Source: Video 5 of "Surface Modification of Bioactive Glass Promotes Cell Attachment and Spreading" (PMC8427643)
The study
The authors culture mouse embryonic fibroblasts (MEF) on silicate-based (S53P4) and phosphate-based (Sr50) bioactive glasses, either untreated, surface-treated, or surface-treated and coated with fibronectin, and compare how the cells behave on each.

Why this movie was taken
It is one of six time-lapse videos, one per glass condition, used to track cell movement and division. Here the substrate is Sr50 washed in basic buffer (Tris-HCl, pH 9) and silanized with APTES (WBS), with no fibronectin coating; the medium contains serum. Cells were given 2 h to attach before imaging. Single panel, greyscale transmitted-light view (it looks like phase contrast), EVOS FL Auto microscope, 20× objective; no fluorescent marker is described for the live imaging. Imaging lasted 12 h; the file has 35 frames, and the frame interval is not stated (about 20 min if the file spans the whole period). Scale bar 50 µm.

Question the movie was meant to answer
How do fibroblasts attach, change shape, move and divide on surface-treated Sr50 glass over 12 h?

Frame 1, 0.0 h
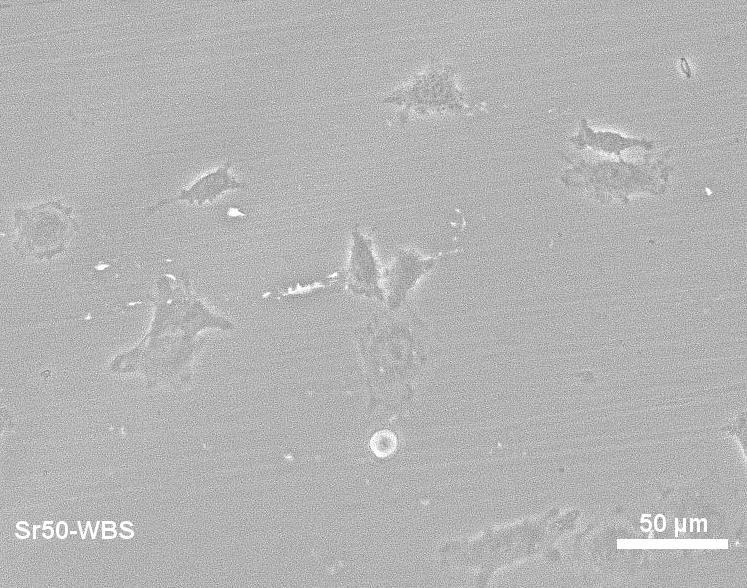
Mouse embryonic fibroblasts are settling on a dissolvable phosphate glass, and about two hours after seeding most have already attached and begun to spread. Fibroblasts generally grip a surface through integrins that bind adhesive proteins. No fibronectin was pre-coated here, so the cells probably rely on fibronectin and vitronectin adsorbed from serum, helped by the amine groups APTES leaves on the glass, and on matrix they secrete. Bound integrins build focal adhesions, actin pushes the edge outward, and myosin pulls the body forward. The movie tests whether this treated surface supports that cycle, and division, for 12 h.

The cells are at different stages. A disc-shaped cell with a ragged margin all round has spread without choosing a front, while the thin, low-contrast cells with several corners are flattened and pulling between separate anchorage points. Narrower, haloed cells, one with a trailing tail, are thicker and more polarised, suggesting migration. Several cells sit in contact, including a compact one beside a broad, flat one. One cell is round and phase-bright: it may be unattached, dividing or dying, and only later frames can tell. The bright fragments between cells could be debris or membrane left by retracting cells. Cells are sparse, so there is ample free surface to explore.

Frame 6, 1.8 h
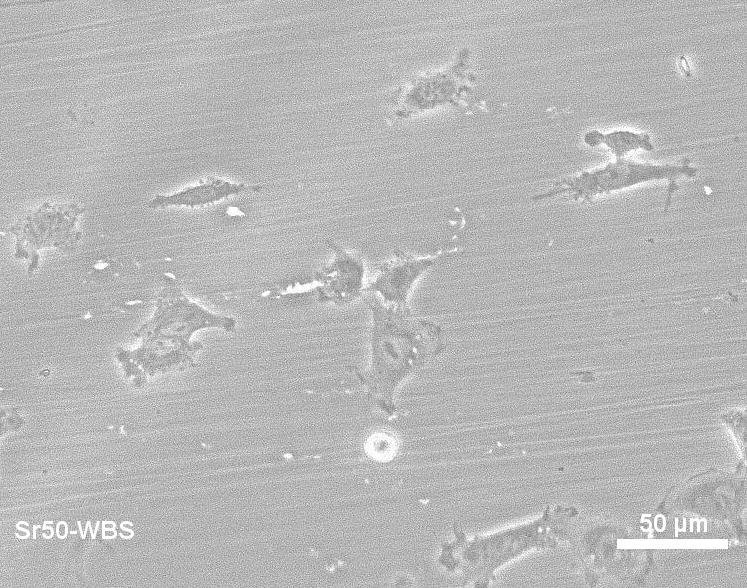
The fibroblasts are trading broad, undirected spreading for tension along an axis, but they are mostly reshaping in place rather than travelling. The broad cell at upper right draws in its sides and becomes a long, tapered cell by about 1.1 h, still touching its compact neighbour. The tailed cell at upper left also becomes a spindle. Probably actomyosin pulls in the weakly held margins while stronger adhesions hold the tips. Both spindles lie close to the direction of the polishing lines, so contact guidance is possible, though two cells cannot establish it.

The cell beside the bright streak extends processes in changing directions, then contracts against the streak, suggesting its front is not yet stable. Below it, the large flat cell pulls in one side into a concave edge.

The multi-cornered patch on the left now resolves into two touching cells; better focus helps, and no rounding preceded it, so division is unlikely. The round cell neither spreads nor divides in 1.8 h, making ordinary mitosis less likely than poor attachment or death.

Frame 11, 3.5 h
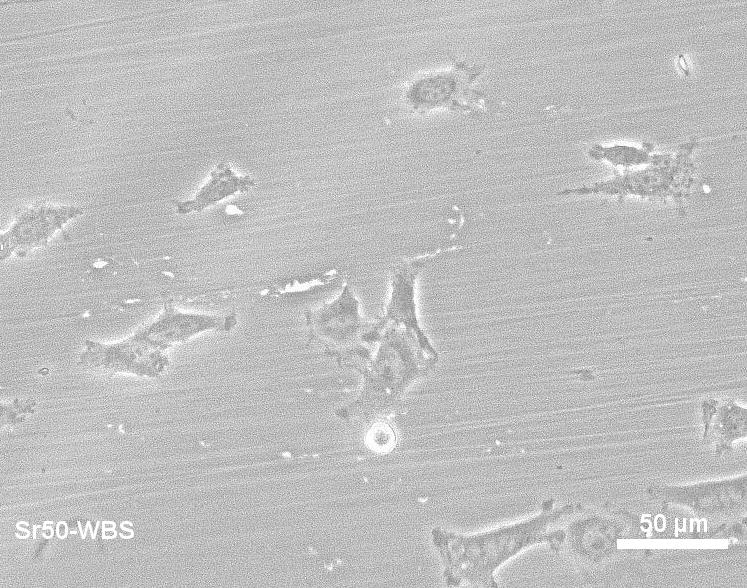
The fibroblasts are now repolarising quickly, building and abandoning fronts while covering little ground. The clearest case is the cell beside the bright streak. It slips below the streak by 2.5 h, still linked by a thin process to the large central cell, then sends a long, forked arm upward at 2.8 h. By 3.2 h the arm has tapered and lost its fork, and by 3.5 h it has mostly withdrawn as the cell spreads broadly at the opposite end. Probably the arm's adhesions did not mature enough to resist actomyosin pull, and actin-driven protrusion took over elsewhere. Because the arm ran across the polishing lines, contact guidance looks weak at best.

Contacts rearrange too: the left pair slides from stacked to nearly end-to-end, and the upper central cell narrows and extends along its large neighbour's flank. The upper-right cell gains a broad end opposite a thin tail, a migratory shape. No cell divides, and the round cell still does not spread.

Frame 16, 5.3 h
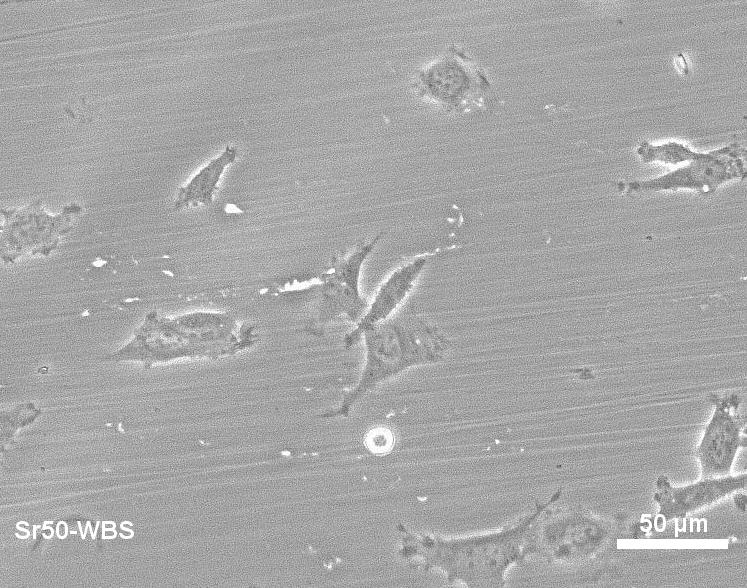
The fibroblasts are still turning over fronts, but the upper-right pair now shows real migration, taken in turns. Its broad cell drops its tail and carries its nucleus about 20 µm forward between 3.5 and 3.9 h, while the compact partner stretches behind into a spindle. At 4.6 h that partner shortens, turns brighter and jumps about 15 µm after it, then lies alongside again by 4.9 h. Probably its rear adhesions released under myosin tension; it flattens again without dividing, which argues against mitosis. Over 1.8 h the compact cell shifts about 20 µm and the broad cell's nucleus nearly 30 µm, though the broad cell regrows a rearward process.

The cell beside the streak repeats its earlier cycle: its arm regrows by 4.2 h, widens to a forked tip at 4.9 h, then largely withdraws as the body spreads at the opposite side. Repeated failure on the same side suggests protrusion is easier than lasting anchorage there. Its neighbour, the upper central cell, gives up the arm along the large cell's flank by 4.2 h and then holds steady as a spindle, while the large central cell draws out a tail.

The left pair packs side by side, obscuring its boundary. The upper-left spindle turns more steeply across the polishing lines, further weakening contact guidance. No division is visible, and the round cell remains unspread.

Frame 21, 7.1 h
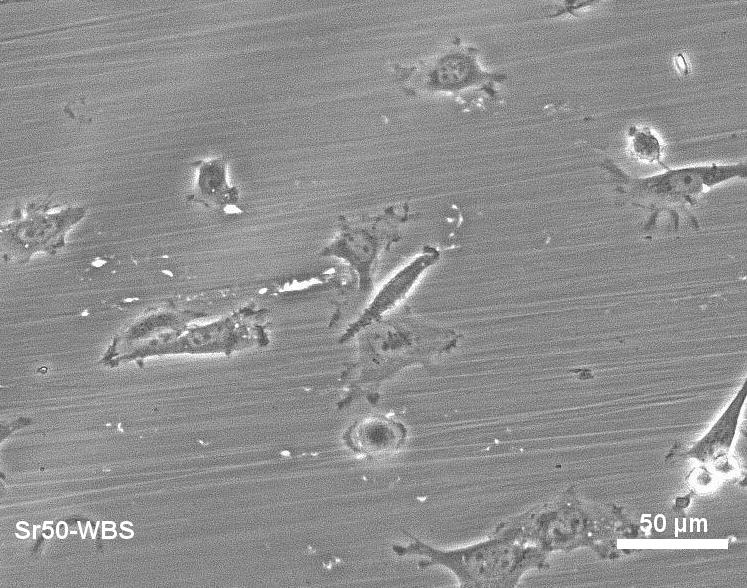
The first division appears here, so this surface holds fibroblasts firmly enough to spread yet lets them release for mitosis. At lower right, the flat cell beneath the tapered one thickens by 6.0 h, is rounding at 6.4 h, is a phase-bright sphere at 6.7 h and two touching bright bodies at 7.1 h. Typically, mitotic cells dismantle most focal adhesions (PMC9106588) and stiffen their cortex, then an actomyosin ring pinches them apart. A dark foot, tethered by thin strands, sits where the rounding cell's tail had ended at 6.4 h, so it probably marks retained adhesion; the daughters have not yet respread.

The long-round central cell starts a thin skirt at 5.6–6.0 h and has lost most of its halo by 6.7 h, so it was a viable late attacher, not a dying cell as I suspected. The streak-side cell now moves its body into its upward arm and spreads there, so that side can support lasting anchorage after all.

The compact upper-right cell rounds up with a rough outline; mitotic entry, detachment or death all remain possible. The upper-left spindle contracts into a compact shape.

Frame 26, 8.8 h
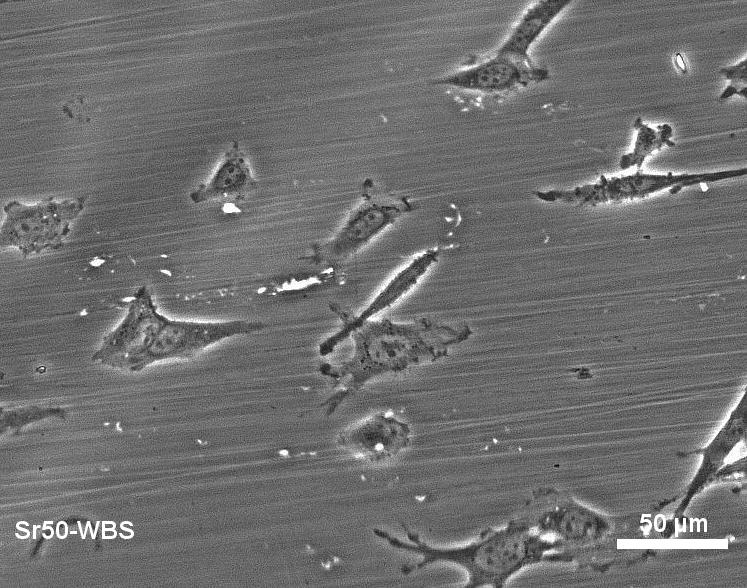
The fibroblasts complete a full division cycle here. The lower-right daughters lose their brightness and darken as they flatten by 7.4 h, elongate by 7.8 h and have largely shifted out of view by 8.1 h, so they re-anchored within about 40 minutes. Rapid respreading is typical after mitosis, as the cortex relaxes and integrin adhesions reassemble. The tapered cell meanwhile sends an arm down beside them and by 7.8 h its tip occupies the dark foot. The foot formed before that arm arrived, at the spot where the mitotic cell's tail had ended, so retained adhesion remains the best reading; the neighbour seems to have taken over the site.

The compact upper-right cell sends out several processes by 8.1–8.8 h and remains single, so its rounding was reversible contraction, not division or death. Its partner withdraws its finger-like processes into a long spindle. The late attacher is now flat but unpolarised, showing that spreading precedes choosing a front.

The streak-side cell truly migrates: its thin tail, still touching the spindle at 8.1 h, lets go by 8.5 h, and its nucleus moves about 25 µm away between 7.8 and 8.8 h. At the top, an incoming cell with its own nucleus reaches a newly tapered one, while the left pair fans out into an arched, two-nucleus outline, probably still two cells.

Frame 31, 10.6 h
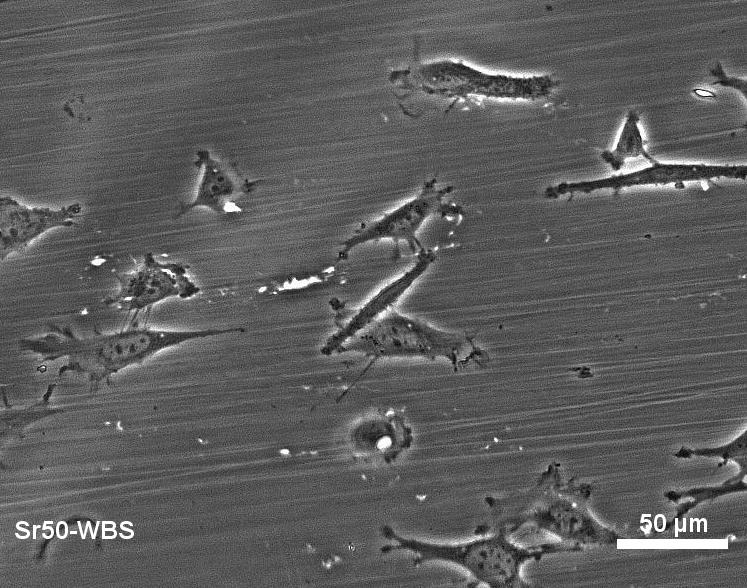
The left pair is pulling apart, confirming that the arched outline was two cells. From 9.5 h the upper cell gathers its body away from its partner, and by 10.6 h only fine strands join them. These strands are probably retraction fibres or remaining cell–cell attachments stretched by actomyosin tension. The lower cell extends its opposite end and elongates. Contact inhibition of locomotion, known in other fibroblasts (PMC4509518), could drive this, but one pair cannot establish it.

At the top the opposite happens: the incoming cell joins its neighbour. Its nucleus lies directly above the other at 9.2–9.5 h, its trailing arm draws in, and at 10.2 h two nuclei sit side by side inside one outline that is stretching sideways. Close overlap is the likelier reading; fusion cannot be excluded without a membrane marker.

The streak-side cell contracts by 9.9 h, then re-extends, ending about 15 µm farther from the streak with a process touching the spindle's tip. The large central cell lengthens its rear tail until 9.9 h, then withdraws it, leaving a thin fibre: its rear anchorage has largely released. The compact upper-right cell tapers but keeps a fine contact with its partner. The late attacher remains unpolarised, and a bright body over it enlarges steadily. No division is visible.

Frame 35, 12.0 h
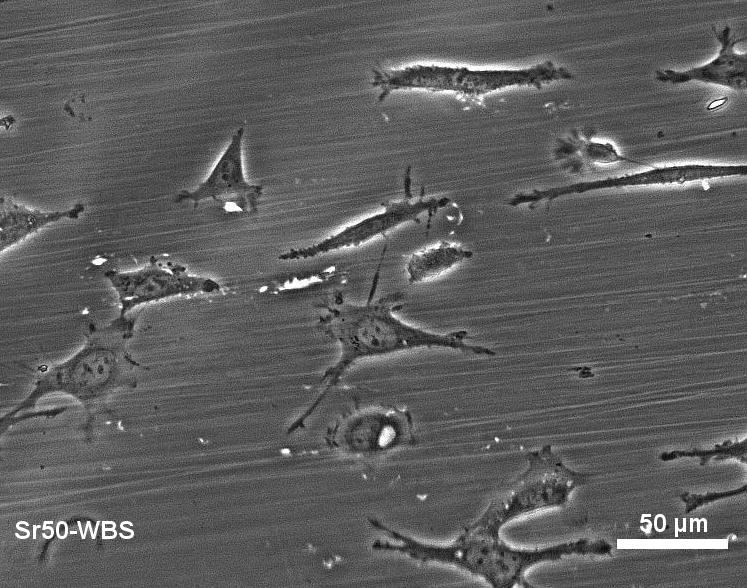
The spindle beside the large central cell finally lets go. It still lies along that neighbour at 10.9 h, but by 11.3 h its lower end has snapped back toward the upper tip, leaving a short, bright body that stays single and darkens by 12.0 h. Probably its rear adhesions failed under stored actomyosin tension; mitotic entry is not excluded. The central cell turns multipolar as the spindle leaves, sending a thin process toward the streak-side cell, which contracts at 10.9 h and then stretches to about 80 µm.

The left pair loses its strands by 11.3 h, yet by 12.0 h the two cells touch again through processes, so their separation was not lasting repulsion. A second pair, at the bottom, also opens a gap crossed by fine strands at 10.9–11.3 h but stays joined at one end at 12.0 h. The compact upper-right cell spreads a fan away from its partner, tethered by a thin strand, while the partner's tip advances nearly 20 µm, almost all of it after 11.6 h.

The two joined top cells stretch into one long outline. The late attacher still has no clear front. Fibroblasts remain attached and motile at 12 h, with one division clearly seen.

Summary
Fibroblasts move by gripping the glass, pushing an actin-rich edge forward and pulling in whatever is weakly held. Integrin adhesion and myosin tension are inferred here, since nothing is labelled. At 0.0 h most cells are attached, many of them flat and without a front. By 1.8 h several taper into spindles. From 2.5 to 5.3 h they build and abandon protrusions, often with little net travel, although the upper-right pair advances about 20–30 µm between 3.5 and 5.3 h, largely in sudden steps. One cell rounds at 6.4–6.7 h and becomes two bodies by 7.1 h; the daughters flatten and elongate by 7.8 h, then largely leave view by 8.1 h. The initially round cell forms a skirt at 5.6–6.0 h and is flat by 8.8 h, yet never polarises. The streak-side cell frees its tail by 8.5 h and travels about 25 µm. Later, contacts rearrange: the left pair separates and touches again, an incoming cell joins the top cell so that two nuclei share one outline by 10.2 h, and the central spindle retracts by 11.3 h. At 12.0 h the cells remain attached, many elongated or branched.

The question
The movie answers partly. On this surface fibroblasts attach early (0.0 h), with one late attacher spreading at 5.6–8.8 h. They change from broad to tapered or branched shapes (compare 0.0, 3.5 and 12.0 h). They move slowly and intermittently, by extension, contraction and rear release (2.5–5.3 h and 7.8–12.0 h). One division is clear at 6.0–7.8 h; the upper-right cell's rounding at 7.1 h reversed without dividing. Attachment during the first two hours was not filmed. One field of about a dozen cells, some leaving view, gives no reliable division rate or speed. In the authors' companion movie of untreated Sr50, several cells stay rounded and haloed for much of the 12 h, whereas nearly all are flat here. That fits better spreading after treatment, but one field of each cannot prove it.

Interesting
The late attacher holds a small bright spot at 8.8 h that grows steadily in place, from roughly 15 µm² at 9.5 h to 40 µm² at 12.0 h. Gradual growth favours a vacuole or accumulating material over debris that landed on the cell, and it might relate to the failure to polarise. Confidence is low; membrane and lysosome dyes with confocal sections would distinguish these.

Alignment with the polishing lines comes and goes. Two spindles lay near them at 1.8 h, later arms crossed them, and at 12.0 h the upper-right spindle follows them while the streak-side cell lies roughly 10° off; the long top outline holds two cells and is poor evidence. Contact guidance may be weak, or this may be chance. Confidence is low; orientation could be tracked in many cells on polished and smooth glass of the same chemistry.

Cells repeatedly extend long arms and then lose them, suggesting that lasting anchorage, more than protrusion, limits travel. The behaviour is clear, the cause uncertain: a long spindle on untreated Sr50 also collapses to a short bright body in the last interval, so this is not peculiar to the treated glass. Live paxillin imaging with traction measurements, with and without fibronectin, would test whether adhesions fail to mature or myosin pulls them off.

